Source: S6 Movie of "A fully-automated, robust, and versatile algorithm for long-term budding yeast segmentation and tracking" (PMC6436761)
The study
The authors present software that outlines (segments) and tracks individual budding yeast cells, Saccharomyces cerevisiae, in time-lapse images, and test it on several imaging conditions and treatments. It starts from the last time point and works backwards in time.

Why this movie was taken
It is one of a series of test cases with different mating pheromone (α-factor) doses; this one is 9 nM. The cells are cln1 cln2 cln3 mutants (also bar1) whose only G1 cyclin of these three is CLN2 under the methionine-repressible MET3 promoter. They grew in a microfluidic chamber at 25°C in SCD medium for 1 h, then in SCD with 9 nM α-factor and 10X methionine for 5.5 h. Phase contrast, 63X objective, one image every 1.5 min; printed clock 1.5 to 388.5 min. Left panel: phase image with the software's outlines, a different colour for each cell; the colours are labels, not fluorescence. Right panel: the same phase image alone. No scale bar.

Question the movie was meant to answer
How do the cells' number, size and shape change over time before and after the medium switch, and how do the drawn outlines compare with the cell edges in the phase image?

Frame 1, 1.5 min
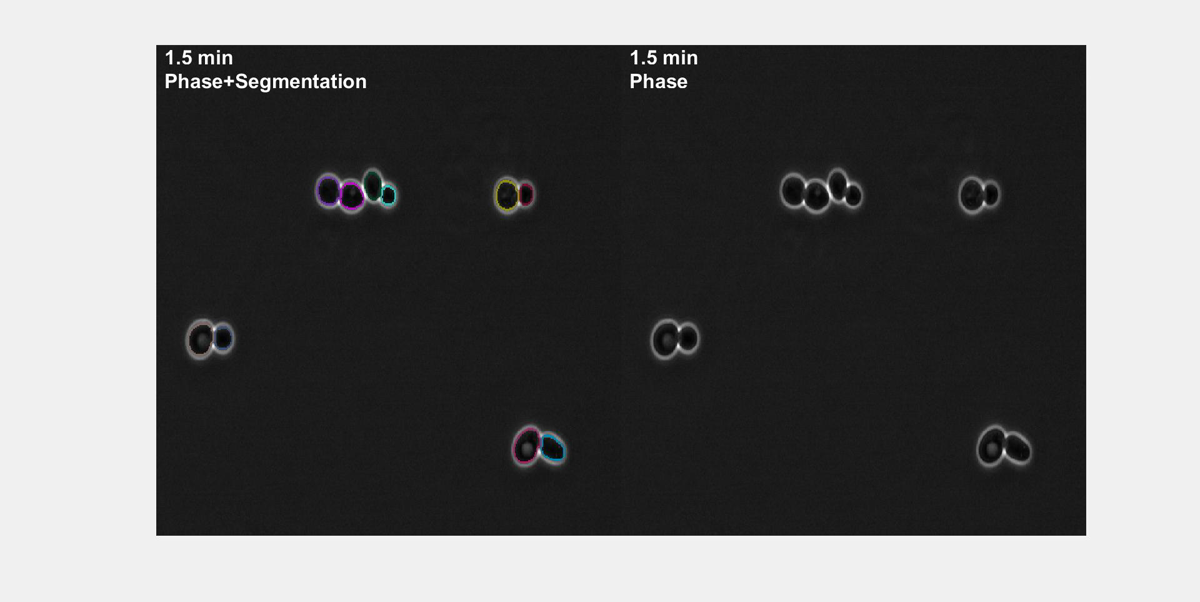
These are haploid budding yeast, in which a mother grows a bud, passes a nucleus into it and divides at the neck. Entry into each cycle normally needs a G1 cyclin (Cln1, 2 or 3) to activate Cdk1. Here the only one is CLN2 under the MET3 promoter, so methionine should shut off new cycles while cells already past Start finish dividing and growth continues. α-factor acts through the receptor Ste2 and a MAPK cascade, which in other work promotes G1 arrest through Far1 and directs wall growth toward a mating projection. Without the Bar1 protease, the cells cannot degrade the pheromone in this way, so the 9 nM dose should hold. The experiment therefore separates growth and shape from division.

At 1.5 min, before the switch, the cells are probably cycling on MET3-driven Cln2: ten rounded to oval bodies sit in three pairs and a chain of four, with smaller partners consistent with buds or recent daughters. Phase contrast cannot show whether each neck is still open or cytokinesis is complete. None has a pointed projection. The software gives each body, including the small ones, its own outline, mostly just inside the bright phase halo, and divides touching partners at their necks.

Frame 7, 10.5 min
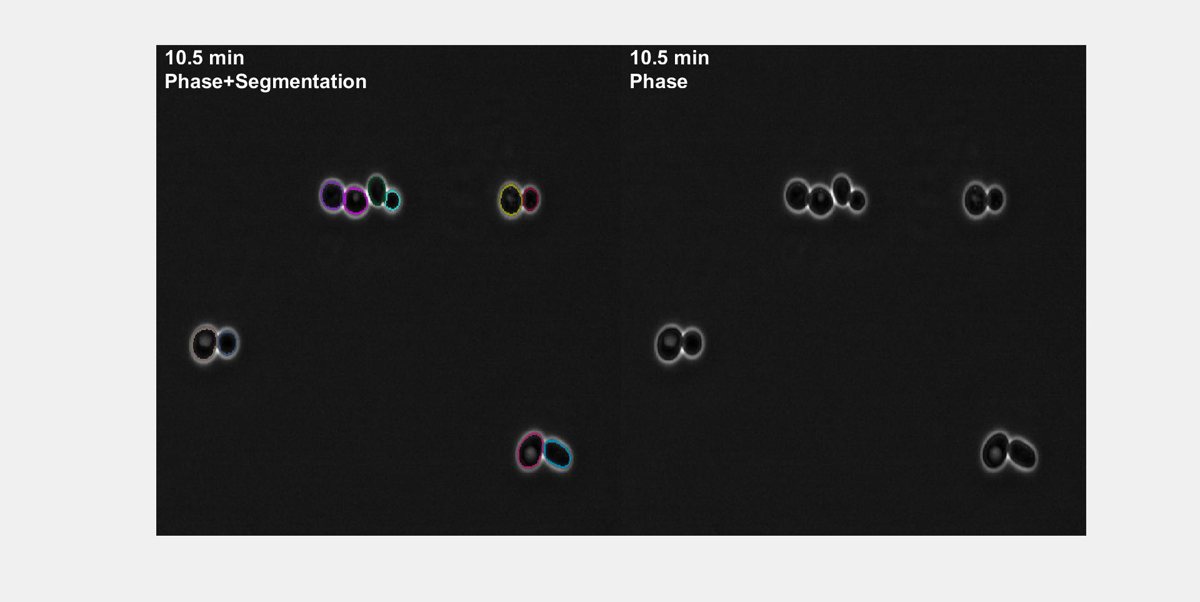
The cells stay in the same stage of their cycles, with growth too slow to change their form much in 9 min. The ten bodies keep their pairings, and no new bud emerges and no partners separate. The clearest candidates for growth are the small partners of the three pairs, whose outlined areas gain roughly a tenth while the large companions in the left-hand and lower pairs barely change. That would fit buds still receiving most of the new membrane and wall, because in other work actin cables guide secretory vesicles into the bud. It would equally fit young daughters growing in G1 after division, and gains this small are close to the limit of what the outlines resolve.

The medium switch is still about 50 min away, so this calm says nothing about pheromone or Cln2 shut-off. All cells shift together, as expected from field drift, since yeast do not crawl. Each outline follows its own cell and still separates the partners at their necks.

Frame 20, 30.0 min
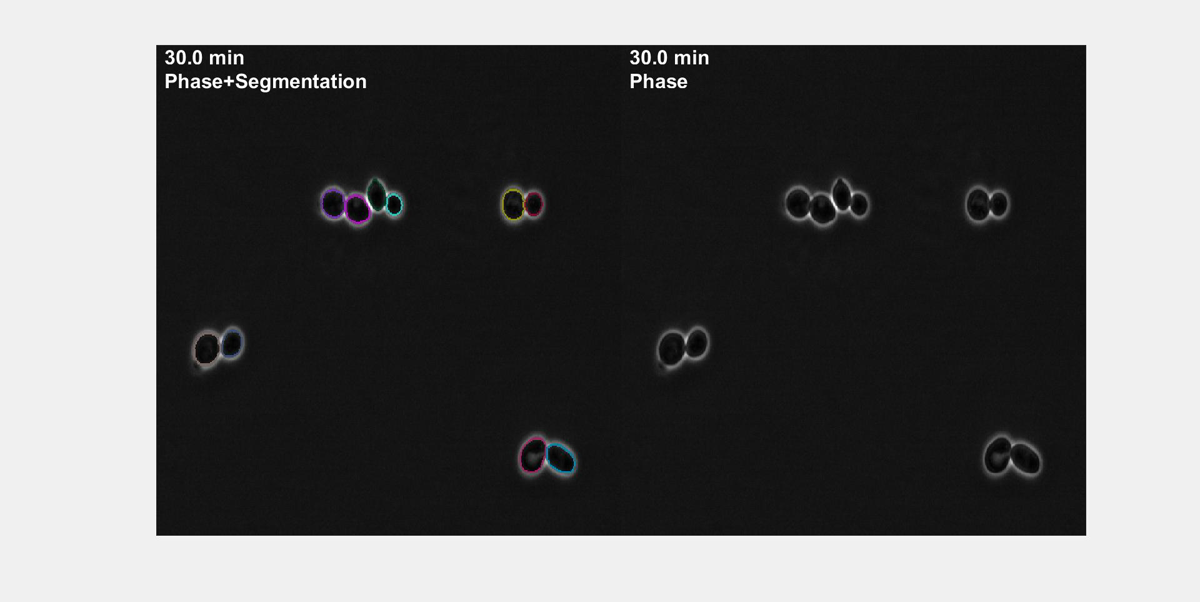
At least two cells, and probably a third, now appear to be starting new buds, which fits a population still passing Start on MET3-driven Cln2. In the chain, the oval third cell narrows to a small tip at its free end by 27-30 min. In the left-hand pair, a faint knob appears low on the larger cell, away from its partner, from about 24 min. A fainter dark spot also lies in the halo on the free side of the chain's first cell by 27-30 min. In other work, Cln-Cdk1 activity lets Cdc42 polarise actin and secretion to one site, giving this kind of local outgrowth. With the switch still 30 min away, these should not be mating projections. The knob and spot are dim, perhaps out of focus, so their identity is provisional.

If they are buds, their parent cells have probably already divided from their attached partners. The small partners meanwhile grow steadily: those in the left-hand, right-hand and lower pairs have gained about a third in outlined area since 1.5 min, while their large companions gained about a tenth or less. This fits daughters growing toward Start, although still-attached buds would look similar. The left-hand one has also swung around the contact, as joined but divided cells can.

The software still draws ten outlines and gives no new outgrowth its own.

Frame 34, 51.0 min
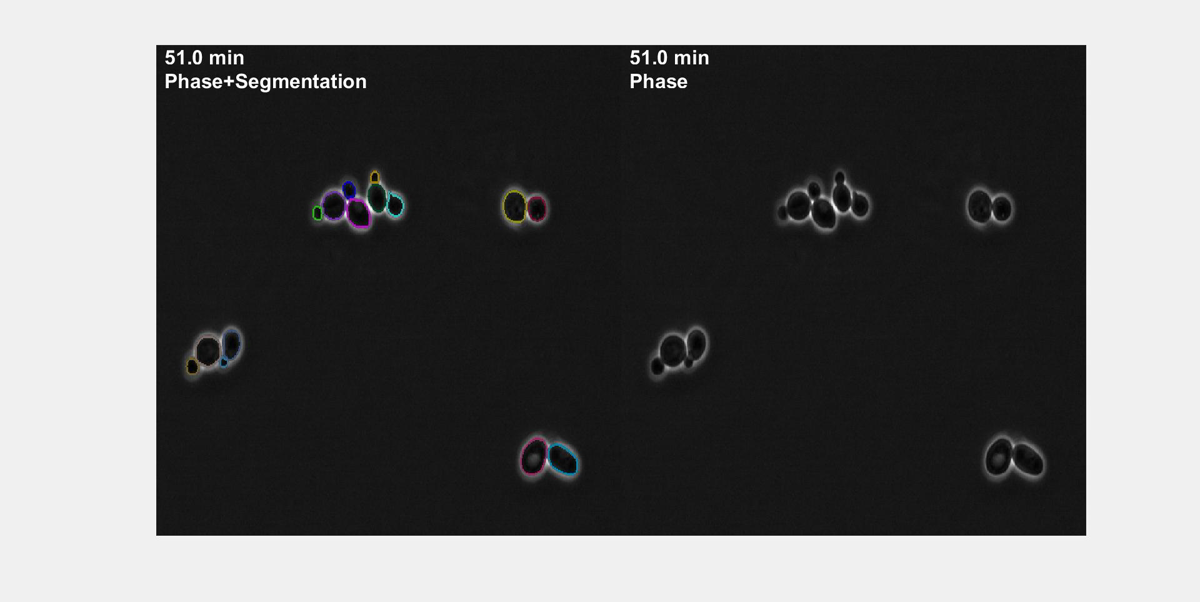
A wave of budding now runs through the population, so many cells have passed Start while MET3-driven Cln2 is presumably still being made. The knob on the larger left-hand cell and the tip on the chain's third cell both grow into rounded buds with narrow necks, confirming the earlier provisional reading. The faint spot on the first cell's free side also becomes a bud. Two more appear: one in the notch between the chain's first two cells from about 33 min, and one at the contact in the left-hand pair, first a small tip at about 36 min. Because a yeast cell makes one bud per cycle, the notch bud probably belongs to the second cell; the contact bud grows out of the lower end of the smaller left-hand partner.

The chain's small fourth cell shows only a small corner beside the third cell from about 48 min, possibly a bud site, and the other two pairs show no bud; some may be daughters still growing toward Start size. The budded cells should be committed to divide even after the switch at 60 min.

The software now draws fifteen outlines, picking up the first two buds about 10 min after they became visible, and the notch bud within about 3 min.

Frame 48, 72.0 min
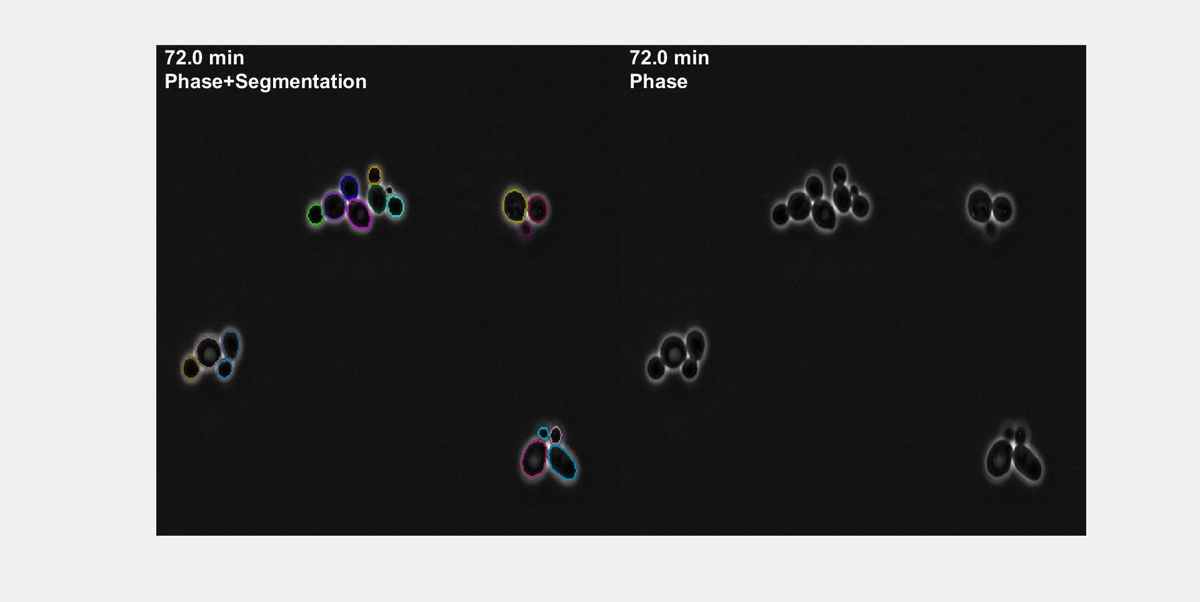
The budding wave has now reached almost every cell: nine of the ten original bodies probably carry a bud, and only one cell of the right-hand pair lacks one. Four new buds appear between about 54 and 62 min: one between the chain's third and fourth cells, growing from the fourth cell's corner by about 54 min; one faint bud below the right-hand contact by about 57 min; and two side by side at the lower pair's contact by 58-62 min. The lower partners probably made one each. Buds beside the contact fit the axial pattern of haploids, and imply that these partners had already divided.

These buds emerge just before or around the 60 min switch, so their cells probably passed Start before Cln2 fell. The older buds keep enlarging through 72 min while their mothers barely change, as expected of committed cells still sending secretion into buds. No mating projection is visible 12 min into pheromone.

The software now draws nineteen outlines; those on the smallest buds are initially irregular, and the fourth cell's bud tip was counted as part of its mother until about 57 min.

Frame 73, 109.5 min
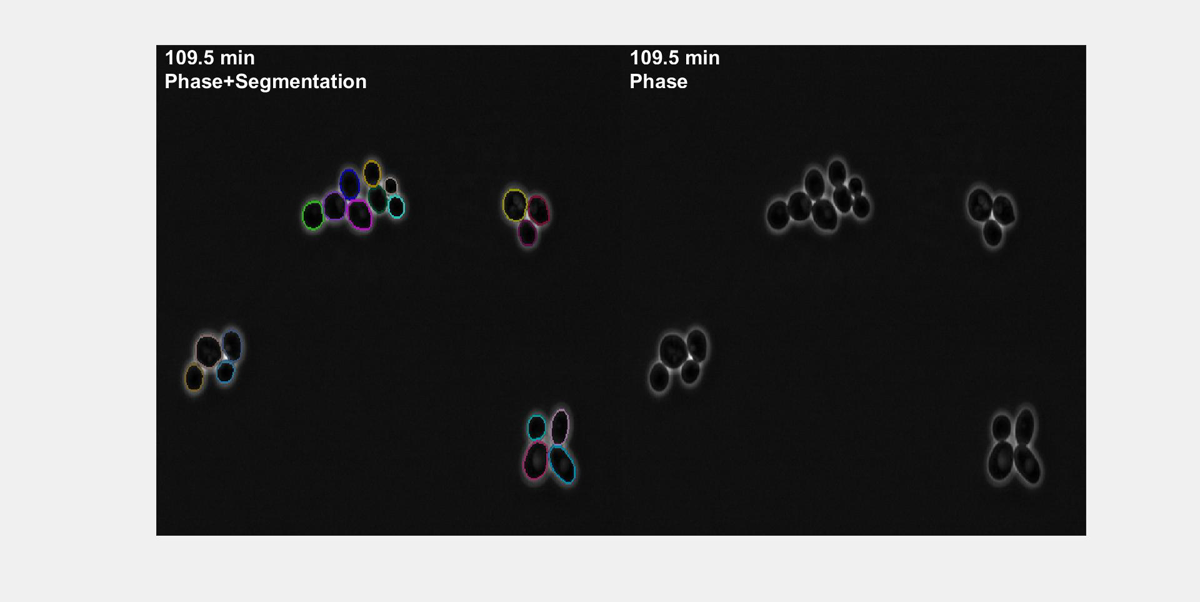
The cells are completing the cycles they had already entered, putting about four-fifths of the gain in outlined area into existing buds while no new bud starts. The two buds of the lower pair enlarge from small caps to about 60% and over 90% of their mothers' length, and each now lines up with a different partner, supporting one bud per cell. The right-hand bud reaches about three-fifths of its larger neighbour's area. Most mothers gain little; the two left-hand ones have begun to enlarge.

The oldest left-hand bud swings around its contact between about 91 and 97 min. This may follow cytokinesis, as the wall septum loosens, though phase contrast does not show the septum. In its mother, the pale body, probably the vacuole, flattens and then loses its rounded form.

The unbudded smaller cell of the right-hand pair changes first in shape. From about 87 min, less than 30 min into pheromone, it draws out a small pointed corner on its free side and keeps growing, still without a bud. It is a candidate for G1 arrest by lost Cln2, α-factor or both, and the corner may be early polarised growth, although it is not yet a clear projection. Most other cells may simply not be due to rebud. The software keeps nineteen outlines, smoother now around the larger buds.

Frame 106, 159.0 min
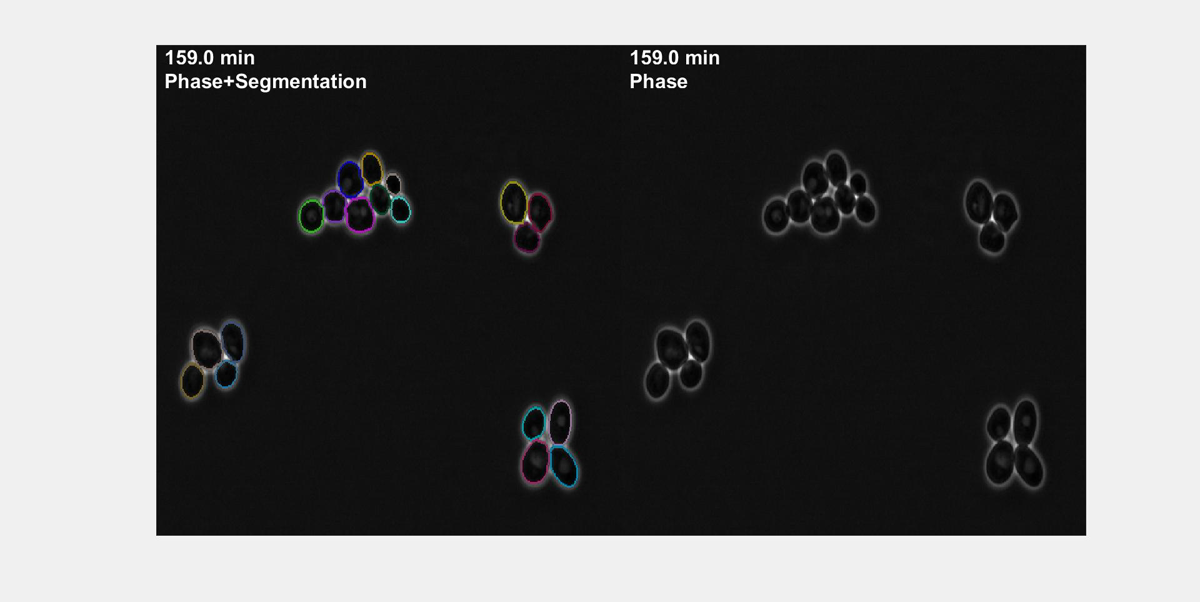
Most of the population now looks arrested in G1 but still growing. No new bud has appeared by 99 min after the switch, and the bodies stay at nineteen. The earliest-budded mothers emerged their buds some 120-135 min ago, so at 25°C they should be about due to rebud, making "not yet due" a weaker explanation. Loss of Cln2 alone could cause this, so it does not isolate α-factor's effect.

Growth is no longer mainly in buds. The formerly budded bodies now gain about as much outlined area as their buds: the chain's second cell broadens, the largest right-hand cell lengthens, and each gains about half its area or nearly so. This fits division having finished and biosynthesis continuing without Start. The bud on the chain's first cell slows most in relative terms, gaining about 30%. The right-hand bud broadens and its contact shifts between about 142 and 159 min, consistent with separation or crowding.

The smaller right-hand cell keeps its pointed outer corner and, from about 130-140 min, adds a second one at its lower end. Neither has a neck, so each could be pheromone-directed growth or an emerging bud. In other work, cells in uniform α-factor form small unstable polarity spots before one stable site (PMC4831791), which would fit a corner that stalls. The outlines follow these changes closely.

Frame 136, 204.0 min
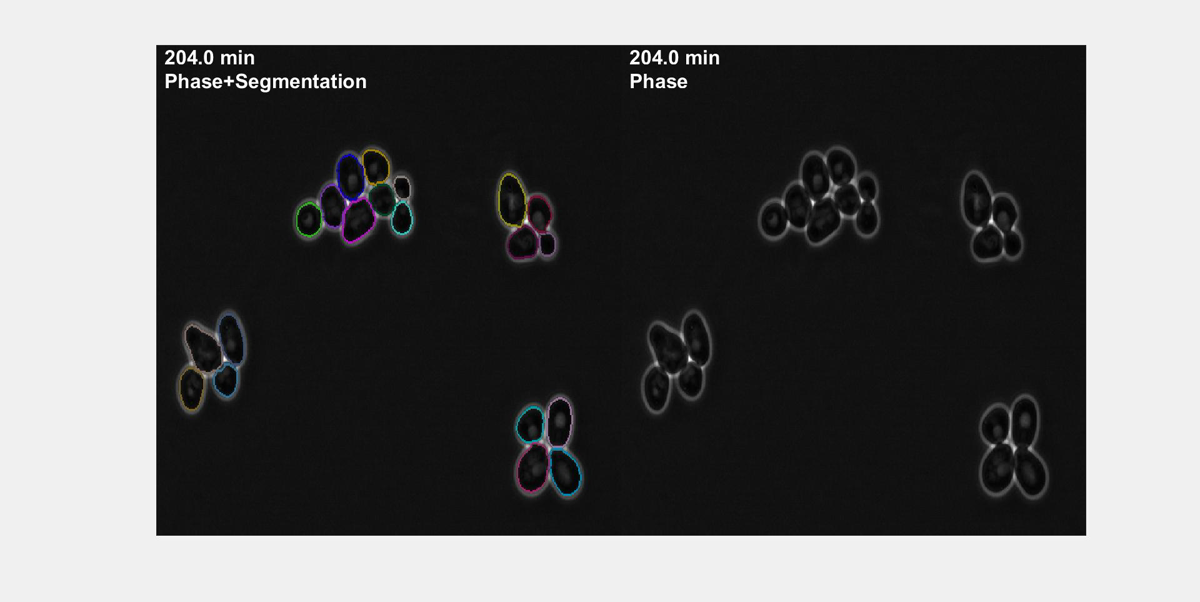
Growth is now becoming polarised in several cells without new buds, consistent with α-factor shaping arrested cells. In the left-hand cluster, the largest cell extends a broad, blunt lobe on its free side from about 166-174 min, still without a neck at 204 min. A large cell on the lower side of the chain cluster lengthens and tapers outward, and the largest right-hand cell narrows toward its free end. These are probably early, wide mating projections, where receptor signalling holds Cdc42 and secretion in one region. In the lower cluster, cells mostly just swell.

One cell does not fit complete arrest: the smaller right-hand cell, which had not budded before, draws its lower corner into a tip and carries a small round bud behind a narrow neck by about 170 min. Its outlined area then stays level from about 160 to 204 min while the bud grows to half its size and the cell below keeps enlarging, as expected of a mother sending secretion into its bud. The older corner on its free side makes no bud. Passing Start this late suggests residual or leaky Cln2, with 9 nM α-factor not blocking it, although phase contrast does not report Cln2.

The software draws twenty outlines from about 170 min; at 166.5-168 min it still counted the early tip as part of the mother.

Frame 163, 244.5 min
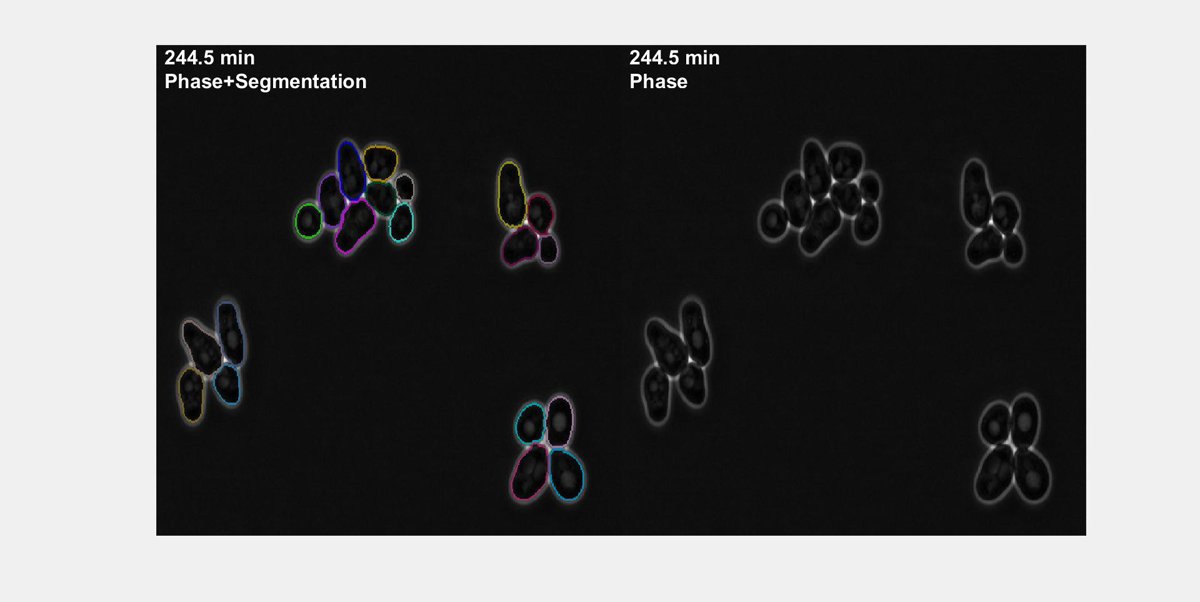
Polarised growth is now the main activity in many of these arrested cells. In the chain cluster, one large cell lengthens outward and the lower one draws into a longer, tapered lobe. The largest right-hand cell, the left-hand cells and one lower-cluster cell also extend at their free ends; the largest right-hand cell and the chain's longest cell gain length at constant width. No lobe has a bud neck, and the left-hand one has stayed neckless for about 70 min, strengthening the projection reading. Pheromone signalling probably holds Cdc42 over a wide patch in each cell, so wall is added across a blunt tip. Tips pointing in various outward directions fit a roughly uniform pheromone field, though free space may also bias them.

The response is uneven: the small round end cell of the chain cluster barely grows, and another lower-cluster cell swells evenly by more than a quarter in area. The late bud keeps enlarging. Its mother starts to enlarge again by about 225 min, so new material probably no longer goes mainly to the bud, as would follow if the two had divided. Division itself is not visible. The cell below them grows at its opposite end.

No new bud appears, and the twenty outlines follow the lobes closely.

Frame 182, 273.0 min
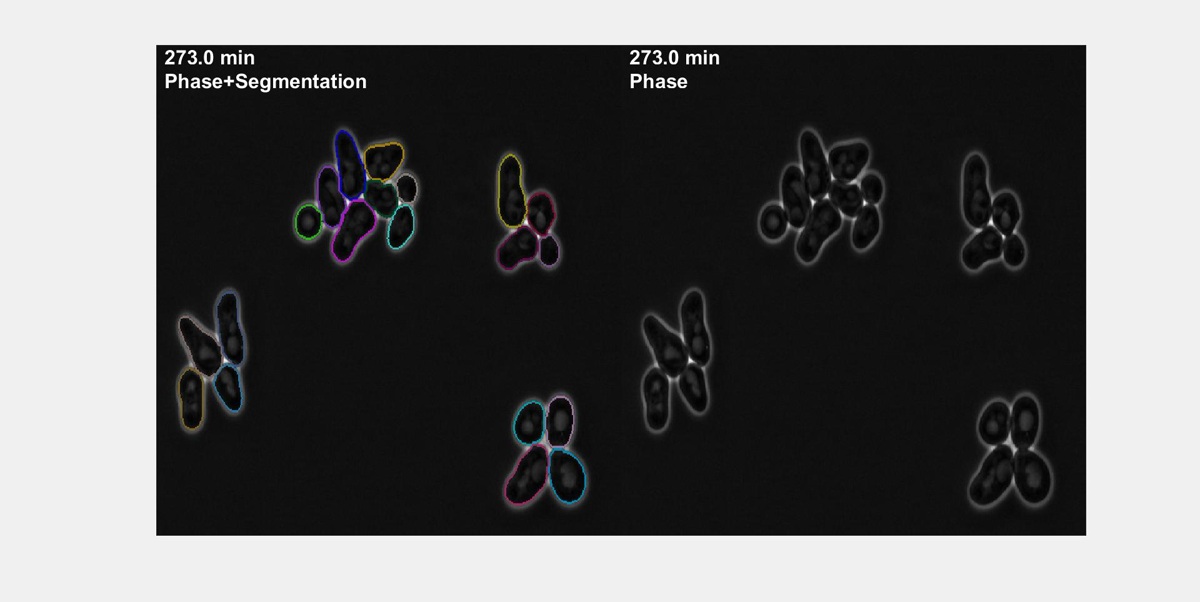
Pheromone-directed growth continues and now recruits another cell. In the chain cluster, the flat-topped cell at the outer edge becomes lopsided from about 255-260 min and draws out a blunt corner toward free space by 273 min. It probably set up its polarity patch later than its neighbours. Cells already polarised keep adding wall at the same ends: the cluster's longest cell gains about a fifth in length while staying as wide, and the left-hand lobe tapers further. Such persistence fits Cdc42 and secretion held at one site by continuing receptor signalling.

The response differs in shape more than in amount of growth. In the lower cluster, one cell extends outward, while its large neighbour and one upper cell gain a similar share of area, just under a fifth, by swelling evenly; only the other upper cell changes little. Biosynthesis therefore continues in cells that do not polarise. The chain's round end cell stays round and hardly grows. The late bud also gains about a fifth in area and keeps its oval form.

No new bud appears 213 min after the switch, so arrest is holding while growth continues. The twenty outlines follow the tips and the new corner well.

